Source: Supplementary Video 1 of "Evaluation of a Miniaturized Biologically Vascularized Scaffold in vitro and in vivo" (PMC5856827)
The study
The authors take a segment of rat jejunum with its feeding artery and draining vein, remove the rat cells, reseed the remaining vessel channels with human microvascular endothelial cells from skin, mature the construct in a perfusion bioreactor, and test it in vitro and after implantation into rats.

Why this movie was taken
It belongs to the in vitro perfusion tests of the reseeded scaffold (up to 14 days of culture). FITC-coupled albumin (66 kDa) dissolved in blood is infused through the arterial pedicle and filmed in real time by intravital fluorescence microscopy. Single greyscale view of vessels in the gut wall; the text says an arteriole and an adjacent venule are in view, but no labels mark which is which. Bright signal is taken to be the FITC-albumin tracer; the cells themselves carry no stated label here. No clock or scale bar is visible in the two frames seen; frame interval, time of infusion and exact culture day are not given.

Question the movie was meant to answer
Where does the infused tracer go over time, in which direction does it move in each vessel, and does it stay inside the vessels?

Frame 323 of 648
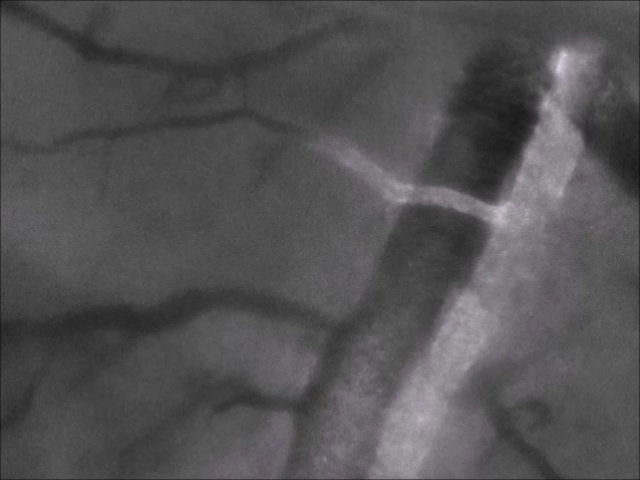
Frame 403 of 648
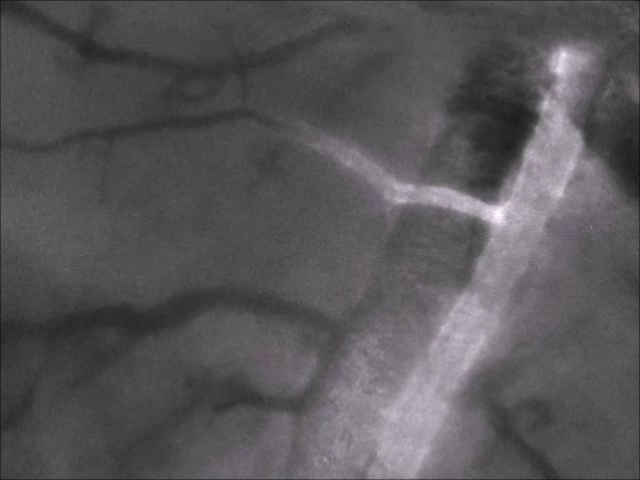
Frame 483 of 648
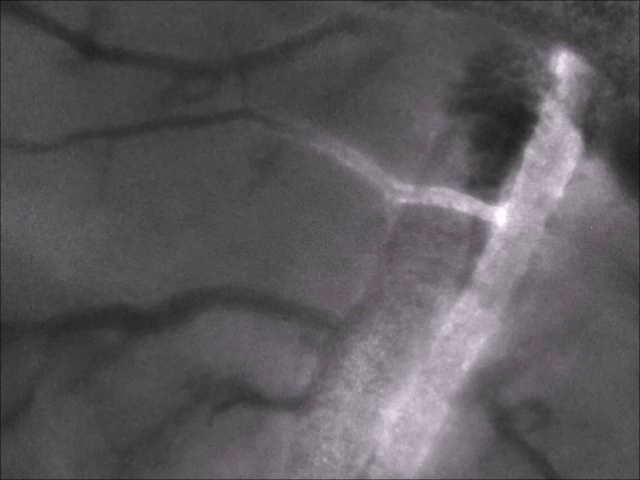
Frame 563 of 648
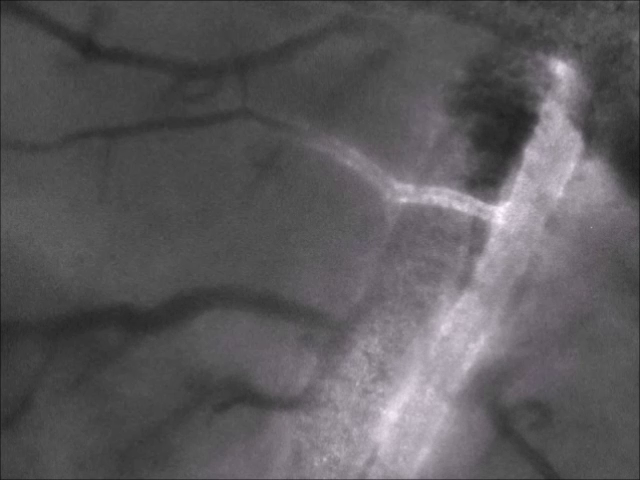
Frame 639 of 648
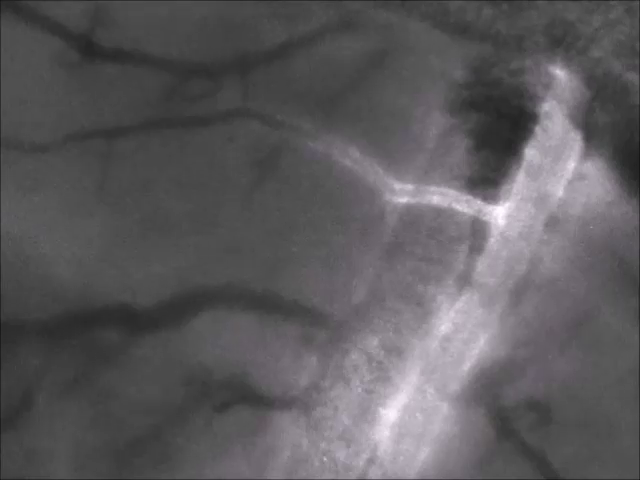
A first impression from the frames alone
The dark tributary stream in the venule shrinks while the tributaries stay dark, suggesting their inflow slows or stops. Seen: at about frames 292-383 a dark layer lines the venule margin near the tributary mouths. By about 483-639 it has largely lightened, and the larger tributary's dark column fades before it reaches the venule, yet the tributary itself stays dark. Established: in laminar flow, steady unlabelled inflow should keep a dark layer along its own wall just downstream of the junction. Inference: the tributaries may be nearly stagnant late in the movie, with labelled venular blood mixing into their mouths. This weakens my earlier reading that they go on delivering unlabelled blood. Depth, or light scattered from the bright venule over the mouth, could produce a similar view.

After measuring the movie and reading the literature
One side-vein may backfill, then barely drain
In one of the two side-veins in view, a weak brightening creeps outward from the main vein as tracer arrives and then almost stops, which suggests but does not prove that this side-vein backfilled briefly and then drained very little.

What fails first. The effect I report is in one of two tributaries; the second does not show it and runs the other way. Flow in the tributaries cannot be checked by tracking cells, because unlabelled moving blood is invisible to that method even in the venule. The only other movie shows surgery.

The first reader saw a dark wall layer in the venule fade while its tributaries stayed dark, and proposed that tributary inflow slows or stops late. The layer does lighten and the far part of the larger tributary does stay dark. But the layer is poor evidence about inflow. Venular flow runs from the bottom of the view upward, and the layer is already present upstream of both tributaries, where it lightens most; just downstream of the larger tributary its share of the core's brightening is unchanged from frame 300 to 600. Some of the fading at the mouth is glow, since the tissue beside it brightens equally.

A better clue comes earlier. As the venule begins to brighten, the larger tributary lightens from its mouth outward, with half-times from frame 245 to 281 over about 110 pixels. The raw lumen shows the same order and brightens in 10 of 10 bins, while 8 of 8 lines in the tissue alongside dim. The change then nearly stops: for 300 frames the lumen level hardly moves although the venule goes from 84 to 139, which glow from the venule cannot explain. The arterial side branch also stops: its tracer boundary reaches x=281 by about frame 400 and then retreats slightly.

My reading is a brief reflux into one tributary followed by very low flow, at about even odds. Reflux, tracer identity and elastic filling are inferred. Against it, contrast dips and recovers along the whole vessel, not only near the mouth, and after frame 345 the lumen/flank ratio slowly declines in 5 of 5 segments. Slow forward drainage with a start-up change in blood density would give much of this. So low flow by about frame 290 is more likely than a late stop, but neither is proven.

The paper presents this field as a complete loop with unidirectional flow and does not discuss tributaries; Fig. 3f' shows them dark without comment, and Fig. 2 has no flow data. It does report about 30% venous return for the scaffold. The nearest paper opened, PMC5635127, shows incomplete throughput in reseeded intestine, and PMC5829701 retrograde venous filling under surgical forcing. What is left as new is a small, single-vessel candidate.

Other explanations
1. Slow steady forward drainage plus a vessel-wide change in blood density or optics during start-up. For: whole-vessel dip and recovery, late decline of ratio in 5 of 5 segments, tip receding about 12 px in some 200 frames, no reflux in tributary 2. Against: raw lumen brightens in mouth-to-far order and the net rise above the starting ratio is almost confined to the proximal part. 25%.
2. First reader's version: inflow slows or stops late (after about 483), read from the shrinking layer. Low flow fits; the timing and the layer evidence do not. 10%.
3. Labelled blood enters from a side branch near x=185 and flows forward. For: the tip stops near there. Against: that end brightens last. 5%.
4. 'Tributary' is an arteriole passing under the venule. Against: the arteriole brightens from about frame 160, the tongue from about 245 with the venule; nothing is seen crossing. 5%.
5. Pure glow from the venule, or unresolved. Glow is rejected for the tongue (slope on venule brightness at x=240 is 0.154 before and 0.011 after frame 290; parallel lines dim) but accepted at the mouth, x=320 and beyond. 5%.
A red-cell column pushed back by plasma, rather than tracer entry, cannot be separated from the best reading.

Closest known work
Nearest: PMC5635127 (opened by keyword), reseeded decellularized rat intestine with throughput 24% of native, in which microspheres injected through the artery of the unseeded scaffold did not fill the venous side. Same: incomplete venous drainage in this scaffold type. Left as new: a candidate reflux and arrest in one individual tributary over time.
PMC5829701 (opened): China ink passes from venules to arterioles in pig limbs after venous arterialization. Same: retrograde venous filling. Differs: surgically forced, end-point histology.
PMC10066218 (opened by keyword): intravital FITC-dextran in transplanted decellularized kidney; discusses obstruction and stagnation pressures, not venous tributaries.
PMC10944460 (opened by keyword): reduced venous outflow in malaria; distant.
PMC10307518 and PMC3937369: abstracts only.

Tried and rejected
Withdrawn from the first draft: that tributary 2 shows a faint version of the reflux. Its flank-corrected gain (up to 5.4) comes mostly from dimming flanks; the raw lumen dims in 5 of 6 bins and the order is opposite.
Cell-motion kymographs: labelled venular mottling moves bottom to top, about 8-11 px per 4-frame update late in the movie, but unlabelled moving blood is untrackable, so the tributary null says nothing.
An earlier darkening of tributary 1 also has half-times running outward (frames 211 near, 235 far); not used, because near the mouth the later lightening cuts it short and may create that order.
The persistent dip at the tributary 1 mouth was not used as proof of inflow; wall shape could give it.
A check used a wrong trace of the arterial branch; discarded, replaced by checks.
Near-duplicate frames (116 of 323 transitions) limit timing and may alias venule speed. Compression smoothing after about frame 605 was avoided in measured windows. No clock, so no real speeds.

